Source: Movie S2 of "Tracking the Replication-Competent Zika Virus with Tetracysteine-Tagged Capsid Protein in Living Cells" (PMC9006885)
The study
The authors insert a short tetracysteine (TC) tag into the capsid protein of Zika virus (Natal-RGN strain, between amino acids 27 and 28; "NR-TC27"). The tag can be labelled in living cells with the membrane-permeable biarsenical dyes FlAsH (green) and ReAsH (red), and they use it to follow capsid protein and virus particles.

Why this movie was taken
To compare capsid protein made at different times in the same cells. Live Vero cells were infected with NR-TC27 virus (MOI 1). FlAsH was applied at 12 h postinfection to label capsid already made (green); ReAsH was added at 13 h for pulse-chase labelling of newly made capsid (red). Overlap appears yellow to orange. No nuclear stain is mentioned for this movie. Single merged panel; the printed clock runs from 0:00 to 119:58 (min:s; stated imaging time 120 min), with about 13 distinct frames, so probably about 10 min apart. How clock zero relates exactly to ReAsH addition is not stated. Scale bar 5 µm.

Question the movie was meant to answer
Does the location or behaviour of the capsid protein depend on when it was made?

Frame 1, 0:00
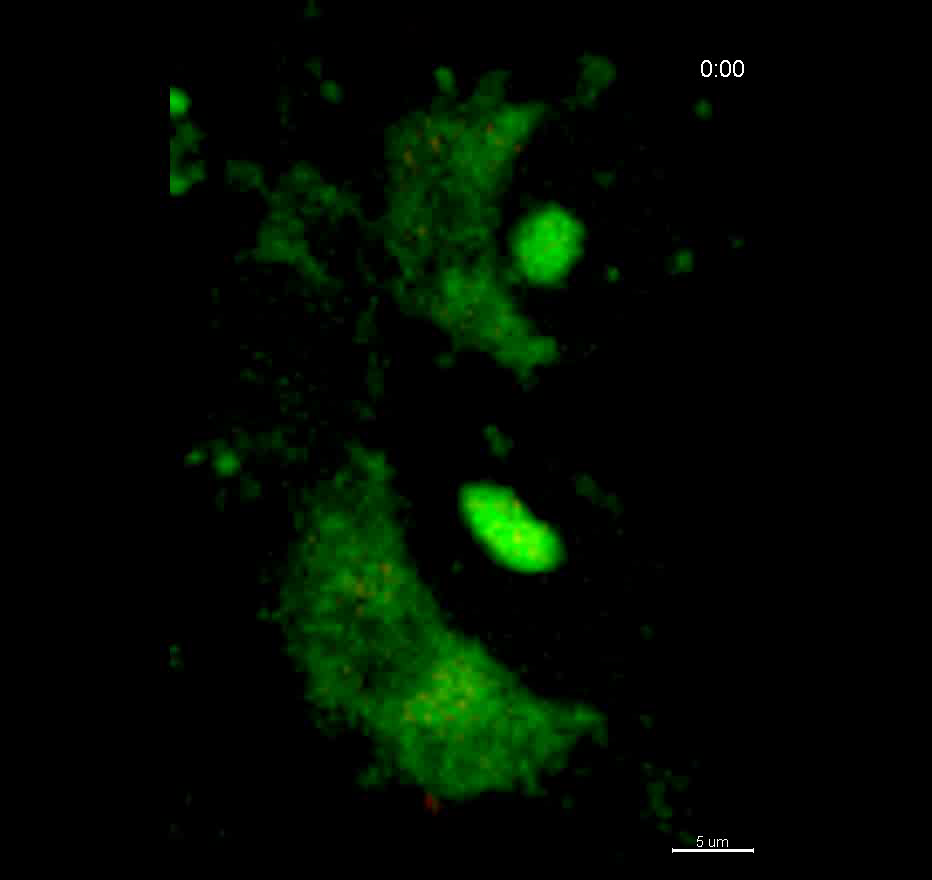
These Vero cells are about half a day into Zika infection and already hold a substantial pool of capsid, split between cytoplasm and nucleus. Flavivirus capsid is known to be made at the ER as the first part of the polyprotein, then cut free by proteases. Some packages genomic RNA into particles budding into the ER, some coats lipid droplets, and some enters the nucleus and gathers in nucleoli. Here the TC tag lets FlAsH mark capsid made before about 12 h, while ReAsH, added later, should mark newer copies, testing whether age affects where capsid goes.

The older capsid fills a cytoplasmic crescent in each of two cells, curving around a dark area that is probably the nucleus. Inside each dark area sits one intensely FlAsH-labelled body, about 4–7 µm long: too small for a whole Vero nucleus and best read as a nucleolus, though no nuclear stain confirms it. In the lower cell, FlAsH is also concentrated in a patch beside the nucleus, perhaps ER-rich assembly membrane.

ReAsH is sparse, appearing as specks within that patch, elsewhere in the cytoplasm and over the lower nucleolus, mostly overlapping older capsid. Little new capsid is detectable yet, and some specks could be older tags FlAsH left unoccupied or nonspecific dye binding.

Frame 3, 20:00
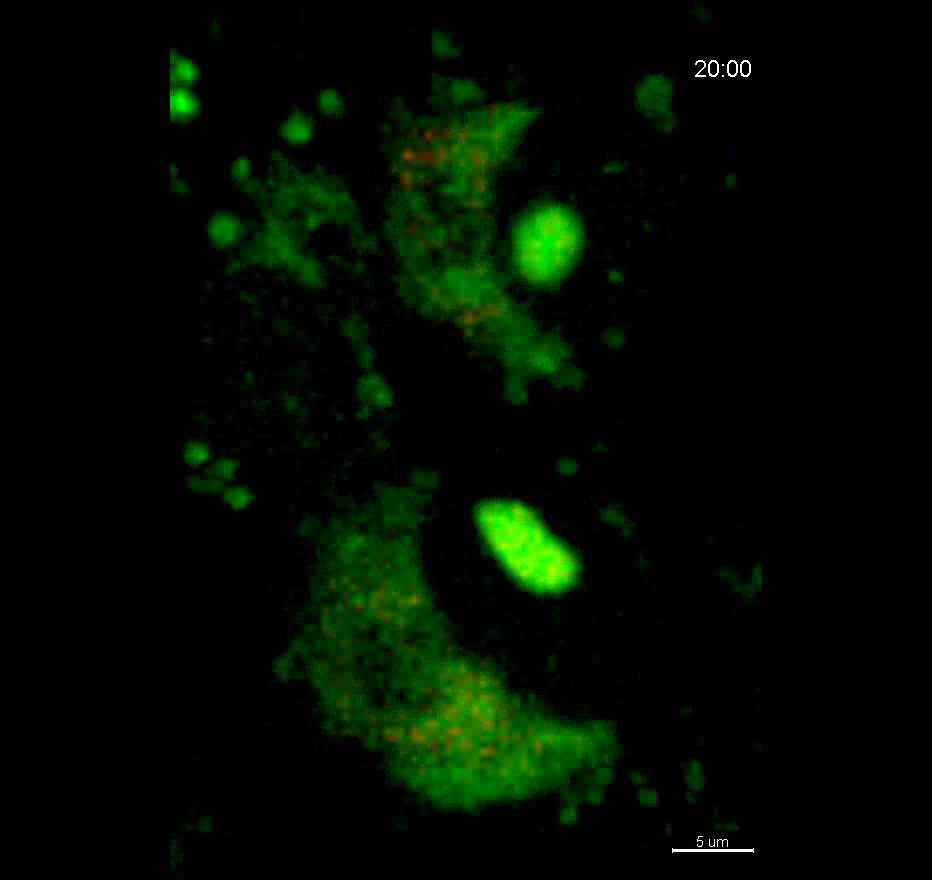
Both cells are probably adding newly made capsid to the pool they already hold, mostly in the same cytoplasmic regions. ReAsH rises stepwise over these 20 minutes. In the lower cell it builds up as fine grains within the FlAsH-rich patch beside the nucleus, as expected if capsid is still being made and retained at the same ER-rich membranes. In the upper cell it gathers in the crescent, most clearly at one end on the side away from the nucleus, where some spots show little FlAsH and so may be mainly new capsid.

Both presumed nucleoli also gain a weak ReAsH signal, and their FlAsH rises too, by about a tenth in the upper one, while the crescents' FlAsH does not. Older, already labelled capsid may therefore still be entering the nucleoli, although late FlAsH binding or a focus change could do the same. Some new capsid may be arriving with it, plausible for a small, basic protein. But ReAsH still entering the cells and filling older, unoccupied tags would give a similar rise, so synthesis and import are not yet proven.

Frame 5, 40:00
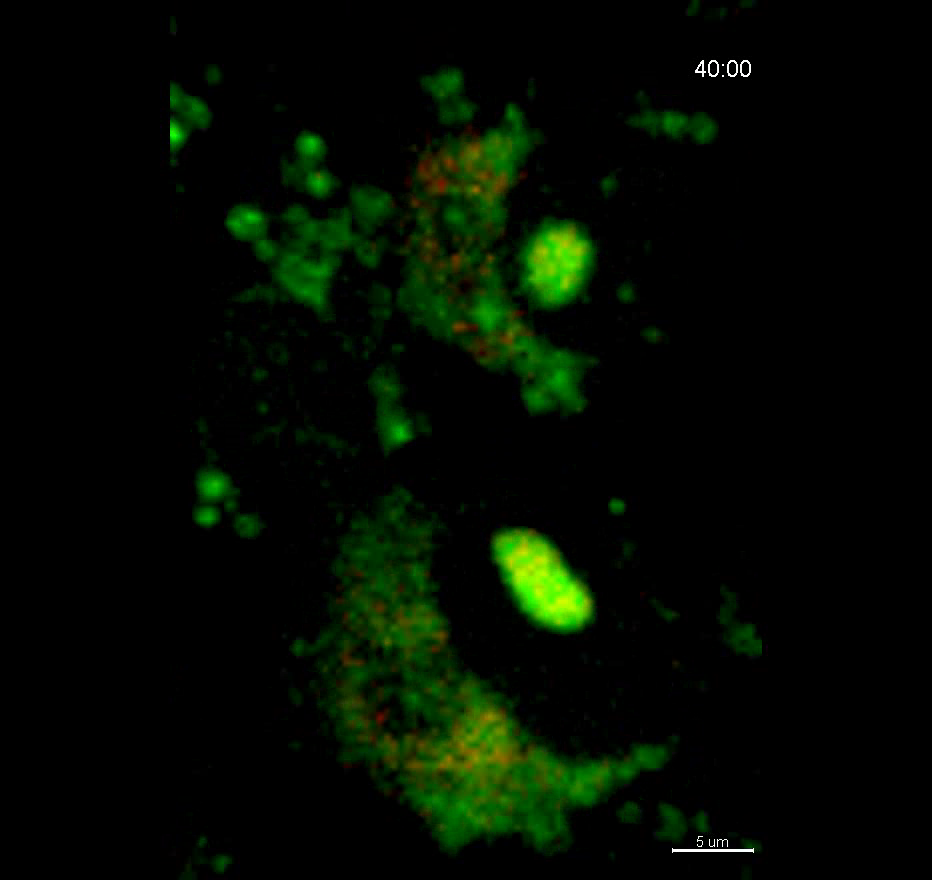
Capsid that binds ReAsH is now accumulating clearly in both presumed nucleoli: their weak signal at 20:00 has strengthened stepwise into a mottled overlap with FlAsH, which shows no obvious loss. The surrounding nucleus stays dark, so if this is newly imported capsid, it probably crosses the nucleoplasm at low concentration and is held in the nucleolus, perhaps by binding ribosomal RNA. Late filling of vacant older tags remains possible.

In the cytoplasm, ReAsH keeps building in the same places, the lower cell's perinuclear patch and the two ends of the upper crescent, suggesting that new capsid joins established sites rather than going somewhere different. The rounded FlAsH bodies around the cells gain almost none; they may hold older capsid that exchanges little, or nonspecific FlAsH.

The lower crescent's tip has become thinner and longer, through cytoplasmic remodelling or a small focus change.

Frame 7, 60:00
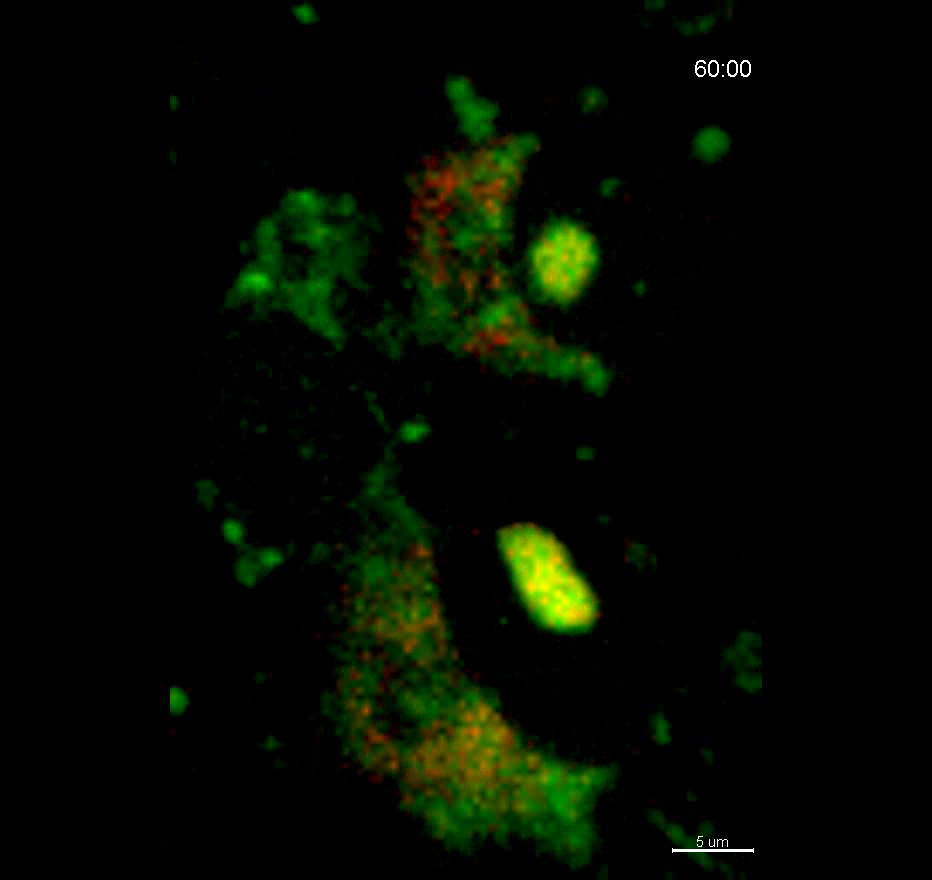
Newer capsid is still joining the older pool in both cells, but the upper cell now separates the two partly within its cytoplasm. There, ReAsH strengthens stepwise into a patchy band along the crescent's outer side, away from the nucleolus, and at a spot near its lower end, both poor in FlAsH. These may be ER regions where capsid is currently being made, with older copies already moved on; FlAsH bleaching or energy transfer to nearby ReAsH could also lower FlAsH locally. The lower cell instead keeps the two mixed, with ReAsH spreading through more of its crescent while the tips stay mostly FlAsH.

Both presumed nucleoli gain ReAsH without changing shape, so this compartment probably retains capsid of either age.

The lower crescent's thin tip had withdrawn by 50:00, so its extension was transient. The FlAsH bodies beside the upper cell shift and regroup yet still gain almost no ReAsH, supporting little exchange with newer capsid, or nonspecific FlAsH.

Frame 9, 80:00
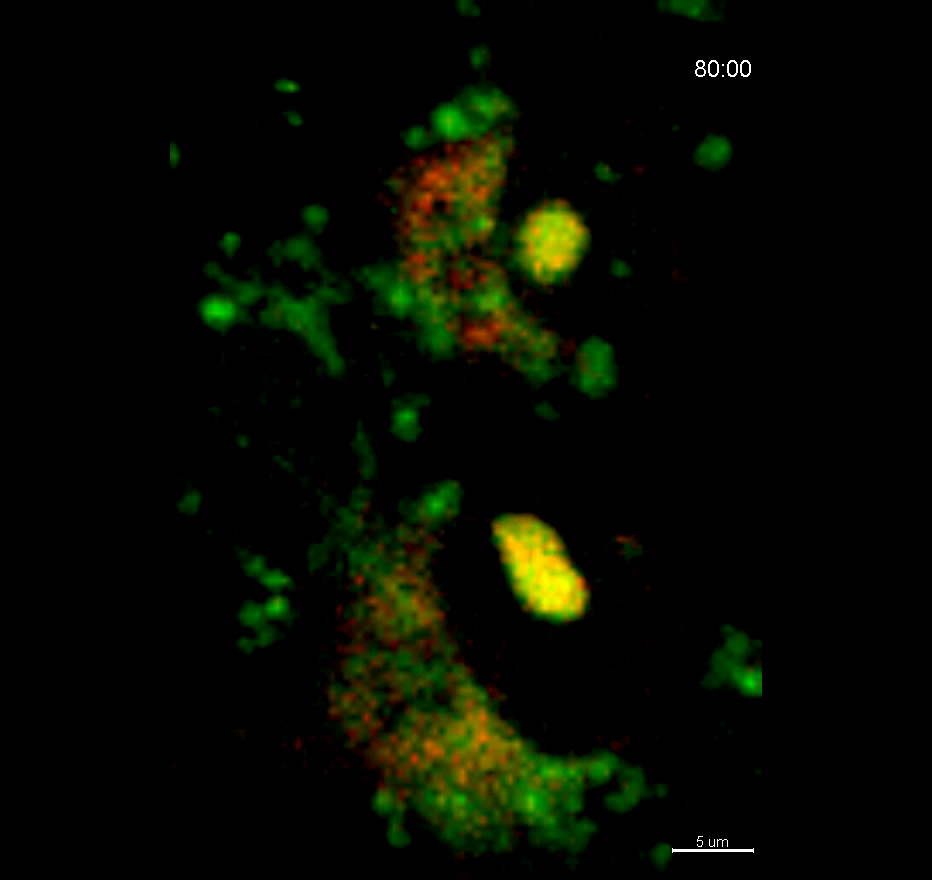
Both cells keep loading ReAsH-binding capsid into their presumed nucleoli. The overlap shifts toward ReAsH at 70:00 and 80:00 by about the same amount in each, so the lower nucleolus stays ahead but the upper is gaining just as fast. Neither changes shape, and the nucleoplasm stays dark, so nucleoli probably keep retaining newer copies beside older ones. FlAsH-labelled bodies around the cells do not fade, so uniform FlAsH bleaching does not explain the shift; energy transfer to ReAsH could still exaggerate it.

In the upper cell, ReAsH spreads from the outer band across most of the crescent's upper half, so the two pools now overlap more there. The FlAsH-poor spot near its lower end persists, which favours a lasting site of capsid synthesis or retention over noise. Just beside it, on the crescent's outer side, a FlAsH-rich, ReAsH-poor patch builds up by 80:00, as if membranes holding older capsid gather there.

The FlAsH-rich edges also remodel. The upper cell's lower tip is replaced by a separate rounded body by 70:00, while lobes at its other end stand clear of the crescent at 70:00 and touch it again at 80:00. The lower crescent's end throws out thin, beaded strands at 70:00 that become short lobes by 80:00. These may be membranes extending and breaking up, or structures moving through focus. They remain nearly free of ReAsH, so newer capsid probably seldom reaches them, unless their FlAsH is nonspecific.

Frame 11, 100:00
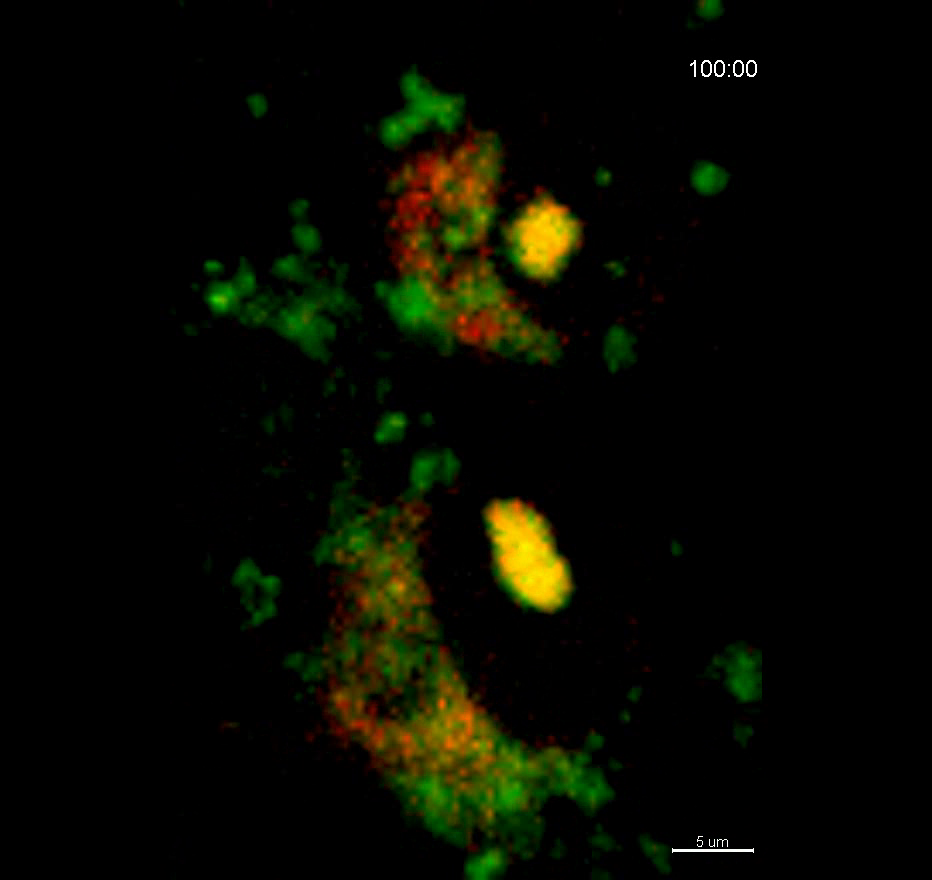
Both cells keep adding ReAsH-binding capsid to their presumed nucleoli, and the upper cell has caught up: its nucleolus, still slightly FlAsH-weighted at 80:00, shifts stepwise to ReAsH-weighted by 100:00, while the lower one moves a little further the same way, its ReAsH now close to the brightest level the display can show. That both respond alike, with no lasting change in shape, favours a common route of import and retention for capsid of either age.

In the cytoplasm the ages mix less evenly. The upper cell's outer band and lower spot become richer in ReAsH, while the FlAsH-rich patch directly beside them becomes brighter in FlAsH and gains little ReAsH, so neighbouring membranes probably hold capsid of different average age. A FlAsH gain there also argues against general bleaching and suggests that older capsid is still being gathered into this patch, unless it has moved into focus. The lower cell now builds a similar but weaker ReAsH-rich margin at the outer bend of its crescent, so its pools are no longer as uniformly mixed as at 60:00.

The FlAsH lobes capping the upper crescent are again parted from it by a narrow gap at 100:00 and remain almost free of ReAsH, consistent with a distinct, slowly exchanging compartment or nonspecific FlAsH.

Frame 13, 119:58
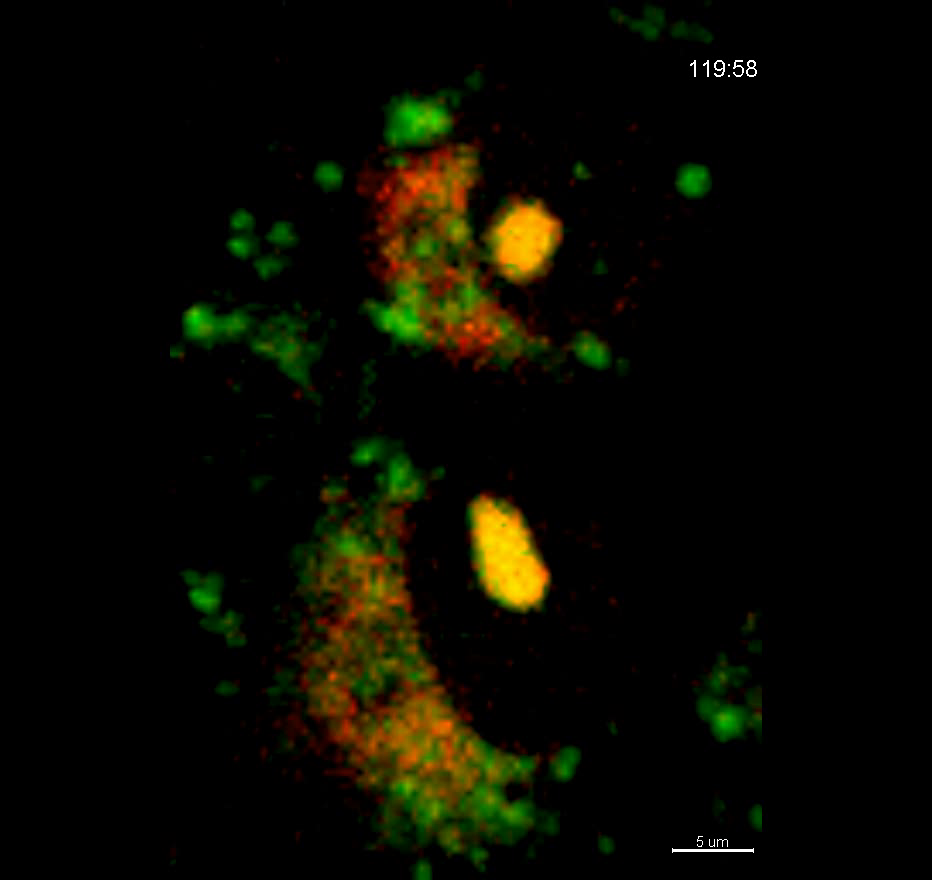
By the end of two hours, both cells hold ReAsH-binding capsid in the same two main places as the older pool: the perinuclear crescent and the presumed nucleolus. Both nucleoli shift a little further toward ReAsH, the upper more clearly because its FlAsH also declines, and their ReAsH is near the display's limit, so further gain would be hidden. The nucleoplasm stays dark apart from faint scattered ReAsH specks. Continued nucleolar retention of newer copies is the likely reading. The lower nucleolus has turned by about 25° since 0:00 without changing shape, so the nucleus itself may be rotating.

In the lower cell, ReAsH spreads along the crescent's length, and the margin at the outer bend persists and is now its most ReAsH-rich part, so the local separation seen at 100:00 has lasted. The upper cell stays segregated too, its outer band and lower end ReAsH-rich beside the FlAsH-rich patch, which has brightened again in FlAsH but now takes up some ReAsH.

The upper crescent's FlAsH lobes round into one body, touching the crescent at 110 minutes and lying close against it at the end. A FlAsH extension at its lower tip leaves a separate body. Such structures gain a trace of ReAsH but still carry about a tenth of the crescents' level.

Capsid age thus seems to change the local mix more than the main destination, provided ReAsH truly reports new synthesis.

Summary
Zika capsid is known to be made at the ER; some copies package RNA, while others enter nucleoli. In Vero cells, Zika factories are known to form beside the nucleus from about 12 h (PMC5915449). At 0:00, older, FlAsH-labelled capsid fills a perinuclear crescent in each of two cells and one compact body, probably a nucleolus, in each dark nuclear area. ReAsH, intended to mark newer capsid, is sparse.

By 20:00 ReAsH builds in the crescents and weakly in both nucleoli, whose FlAsH also rises slightly at first. Nucleolar overlap is clear by 40:00 and grows through 119:58, first more strongly in the lower cell, with the upper catching up by 100:00. The nucleoplasm stays almost dark, so capsid probably crosses it at low concentration and is retained in nucleoli, as live dengue capsid also is (PMC7260208).

The cytoplasm mixes the pools less evenly. The upper cell holds a ReAsH-rich outer band from 60:00 and, beside it from 80:00, a patch that keeps gaining FlAsH. The lower cell stays more mixed, but a ReAsH-rich margin at its outer bend, seen at 100:00, persists to the end. FlAsH bodies around the cells move and regroup but gain little ReAsH.

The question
Partly answered. Capsid of either apparent age occupies the same main places, the perinuclear crescent and the presumed nucleolus, so time of synthesis does not visibly change its main destinations. Comparing 0:00 with 40:00, 60:00 and 119:58 shows this best. Age may affect local distribution: the ReAsH-rich margins, the upper cell's FlAsH-rich patch and the ReAsH-poor bodies suggest incomplete mixing.

The movie cannot prove that ReAsH marks only new capsid, because late dye entry into vacant older tags would look similar. In other cells ReAsH labelling was essentially complete within an hour (PMC3665623), which makes late entry less likely for the second hour's rise. Uniform FlAsH bleaching is not supported: FlAsH falls by about a fifth in the nucleoli from its early peak and a third in the lower cell's perinuclear patch, but not in the ReAsH-poor bodies. Energy transfer to ReAsH, or loss of older capsid, fits that pattern better. Two cells, without a nuclear marker or tracked particles, say little about differences in behaviour.

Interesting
First, both nucleoli gain ReAsH for two hours while keeping most of their FlAsH and a compact shape. They may retain capsid with slow release. A companion movie of the same virus, with stained DNA, shows ReAsH filling a similar body inside the nucleus beside a cytoplasmic cap, which supports the nuclear location. Moderate confidence in retention, low to moderate in new import. Test with a nucleolar marker, photobleaching of capsid, and cycloheximide before ReAsH, which should block the rise if it requires synthesis.

Second, the FlAsH bodies around the cells and at the crescents' edges stay almost free of ReAsH, even at 119:58. They could be older capsid on lipid droplets, in lysosomes or in shed debris, or nonspecific FlAsH. Low confidence. Test with organelle markers, untagged virus and a swapped dye order.

Third, a small capsid-poor gap near the lower crescent's outer bend is already visible at 10 minutes, faint at 20:00, and clear from 40:00 to 119:58, with ReAsH-labelled capsid around it. It could be an organelle that excludes capsid, such as the Golgi, a vacuole or a replication compartment. Moderately confident it is real, unsure of its identity. Test with Golgi, ER and double-stranded RNA markers, or correlative electron microscopy.

